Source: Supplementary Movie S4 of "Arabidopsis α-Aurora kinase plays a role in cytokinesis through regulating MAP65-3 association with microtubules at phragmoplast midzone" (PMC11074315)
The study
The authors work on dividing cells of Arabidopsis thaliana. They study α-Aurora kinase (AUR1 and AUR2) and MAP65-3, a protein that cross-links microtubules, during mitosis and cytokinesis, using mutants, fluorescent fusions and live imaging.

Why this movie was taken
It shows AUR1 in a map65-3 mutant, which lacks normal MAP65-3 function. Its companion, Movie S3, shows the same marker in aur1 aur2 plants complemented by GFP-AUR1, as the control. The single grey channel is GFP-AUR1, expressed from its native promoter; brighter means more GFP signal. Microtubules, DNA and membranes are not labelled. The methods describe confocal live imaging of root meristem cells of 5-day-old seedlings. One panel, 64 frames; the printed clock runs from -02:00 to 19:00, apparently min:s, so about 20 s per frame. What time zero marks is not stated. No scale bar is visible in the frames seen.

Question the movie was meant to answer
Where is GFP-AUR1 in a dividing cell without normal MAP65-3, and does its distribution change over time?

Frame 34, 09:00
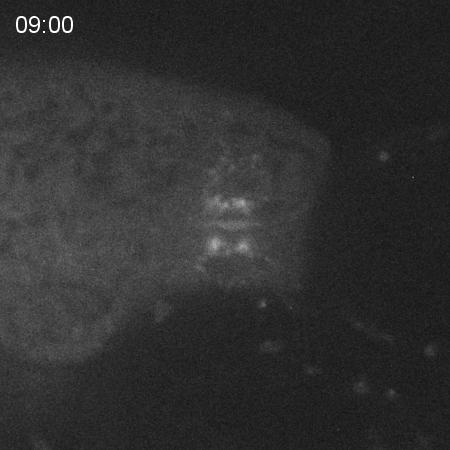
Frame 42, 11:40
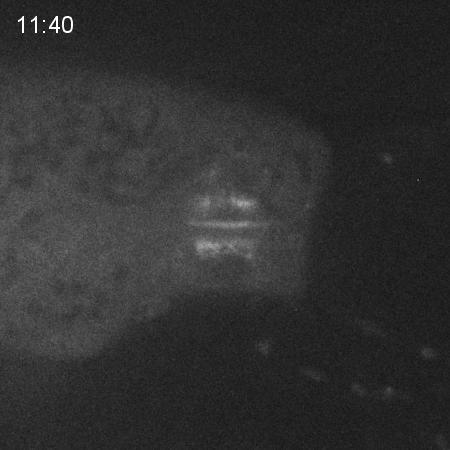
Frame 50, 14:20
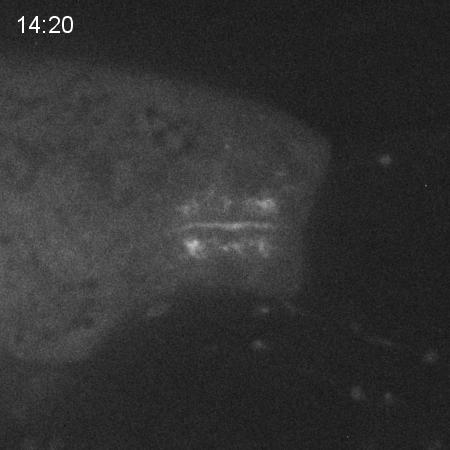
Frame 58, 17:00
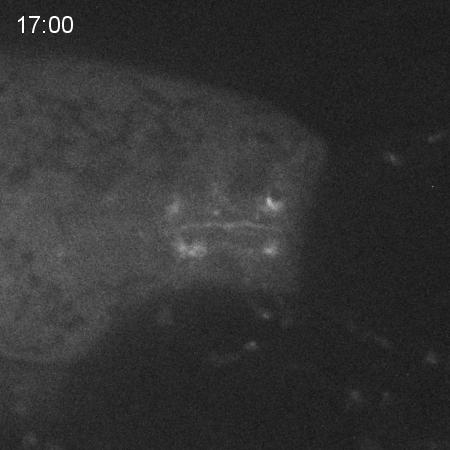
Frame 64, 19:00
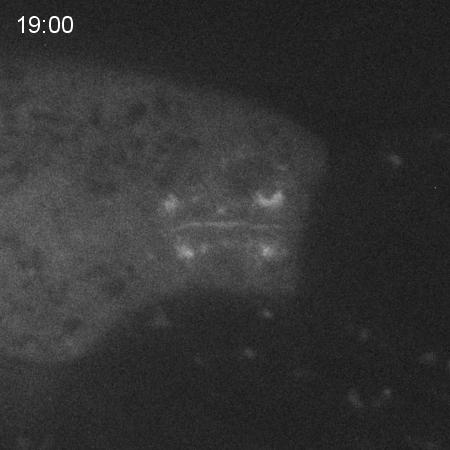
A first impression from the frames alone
AUR1 stays along the whole midline after the flanking centre clears, then fades while the rim foci stay bright. Seen: once the central patches are largely gone (about 16:00), the thin line is still continuous between the corner foci. It dims, clearly by 17:00, while several rim foci remain bright. Known: phragmoplast microtubules disassemble centrally as the array expands, so a purely microtubule-bound kinase should leave with them. The notes report that in the control cell (Movie S3) the midline persists and the side foci fade. Inference: AUR1 may bind plate membrane or a plate-associated protein independently of dense microtubules, and without MAP65-3 this retention may be weaker. The continued brightness of the foci argues against uniform bleaching, but a bending plate leaving focus could explain the dimming.

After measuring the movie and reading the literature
Aurora kinase lingers on the new cell plate
In one dividing plant cell lacking the microtubule cross-linker MAP65-3, the kinase AUR1 stays as an unbroken line along the new partition after the patches beside it have cleared from the centre, then fades; two control partitions do the same more slowly, and the paper already reports the lingering.

What cannot be tested comes first: these movies carry no microtubule or membrane marker, z-stack or drug treatment. They show where AUR1 is, not what holds it there.

When a plant cell divides, the phragmoplast builds the new partition outwards and dismantles its microtubules behind it. A kinase held only by those microtubules should leave the centre with them. The first reader saw AUR1 stay on the midline of a map65-3 cell, then fade, and suggested that it binds the plate and that MAP65-3 strengthens this hold.

The observation is real in the one mutant plate. Central flanking signal falls to near background by frames 54-59, with a weak return at frames 60-62. The midline stays above plain cytoplasm in 80 of 80 bins to frame 64. It then loses about half its signal, from about 43 grey levels to 20-25, without broadening. Cytoplasm rises and the summed rim foci are constant, although the lower left focus falls about 30%. Uniform bleaching is therefore excluded.

Part of the dimming may be optical. A 32% drop at frame 57, twice the largest control step, hits the whole line as the plate becomes wavy. Against this, loss began near frame 51 and a neighbouring region shows no step. This stays undecided.

Both plates in the control movie keep the midline after their flanks clear and later dim, so neither feature is specific to the mutant. The mutant does fade faster: half-time 4.5 against 16 min, steeper than every matched-length control window. That counts against simple equivalence. But it is one plate against one, expansion was not matched, and the estimate includes the frame-57 step. 'Weaker retention without MAP65-3' is unsupported, though not excluded.

The source paper already states the central point: AUR1 remains at the equator after central microtubules disassemble, shown with tubulin in Supplementary Fig. S1. It also concludes that AUR1 localizes comparably in map65-3, and Supplementary Fig. S3 prints the persistent line and, at 17:40, its dimmer state. I found no description of the dimming in the passages read. Related papers place AUR1 at the midline or division plate; I found no such time course in them.

My reading: AUR1 persists on the maturing plate after flanking signal has largely gone, in 3 of 3 plates, and later declines in 3 of 3. That it does so without dense microtubules rests on the authors' fixed control cells. The anchor, and plate ageing as the cause of the decline, are inferences. Only the difference in loss rate remains open; it needs many cells, z-stacks and matched plate widths.

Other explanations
1. Weaker retention without MAP65-3 (0.15). For: mutant frames 47-64 fade at 0.154/min (95% interval 0.127-0.181; half-time 4.5 min), against 0.043/min (16 min) in the control upper plate. The steepest of all control 18-frame windows is only 0.069/min. Against: 1 mutant plate and 1 control plate rated; the plates expand at different rates and stages were not matched; the mutant rate includes the frame-57 step, and after it (0.062/min, 0.014-0.101) matches the late control rate (0.059/min). That late interval is wide, so a match is weak evidence. Not supported, not excluded.

2. The plate partly leaves focus (contribution 0.45; sole cause 0.15). For: 32% step at frame 57 along the whole line, against a largest control step of 16%; the line turns wavy; lower-wall gradient rises from about 1.7 to 2.0. Against: decline began near frame 51; width does not broaden; summed foci are constant and the upper-daughter region shows no step. No z-stack, so undecided.

3. Uniform bleaching (below 0.03). Against: cytoplasm and summed foci do not fall.

4. Sparse microtubules still hold AUR1 at the centre (0.15). For: weak flank signal at frames 60-62. Against: Supplementary Fig. S1, in fixed control cells only.

5. AUR1 moves to the growing rim or is diluted over a larger plate (0.25, compatible with the main explanation). For: right foci brighten. Against: the summed four foci do not rise.

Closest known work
Nearest: PMC11074315 (source, opened in passages): same retention at the equator after central microtubule loss, and comparable localization in map65-3. What is left as new: only the description and timing of the late dimming.
PMC12012799 (opened in passages): GFP-AUR1 at the phragmoplast midline in control roots; TPXL3 absent from the midzone. No late-plate kinetics in passages read.
PMC7139753 (opened in passages): background statement that alpha-Auroras are at spindle microtubules and the division plate. No map65-3 time course found.
PMC13323771 (opened in passages): plate leading and lagging domains, central microtubule depolymerization; not AUR1 retention.
PMC13606213 (opened in passages): TPXL-AUR1 association; nothing found on late plate retention.
PMC10355833 (abstract opening only): phosphoinositide patterning and MAP65-3 at the maturing plate; a lead, not a test.

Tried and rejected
- First midline tracker locked onto the lower flank (row 245-249) in frames 30-35 and 39; replaced.
- Left-foci values in a check rejected because the foci leave that window; remeasured with wide windows.
- Continuity null in a check was contaminated (SD 9.9) because its bands overlap the flanks and foci. Against that null only 1-4 of 10 bins passed after frame 57. Replaced by plain cytoplasm of the same cell (SD 3.6), where 80/80 pass.
- The +/-9 px null in a check includes the midline in its background; +/-24 px used.
- Right-wall position too noisy as a focus check; the upper-daughter region gave no step.
- S3 stage jumps near frames 103-106 corrected by registration.
- Duplicate frames, uniform bleaching and line broadening rejected.

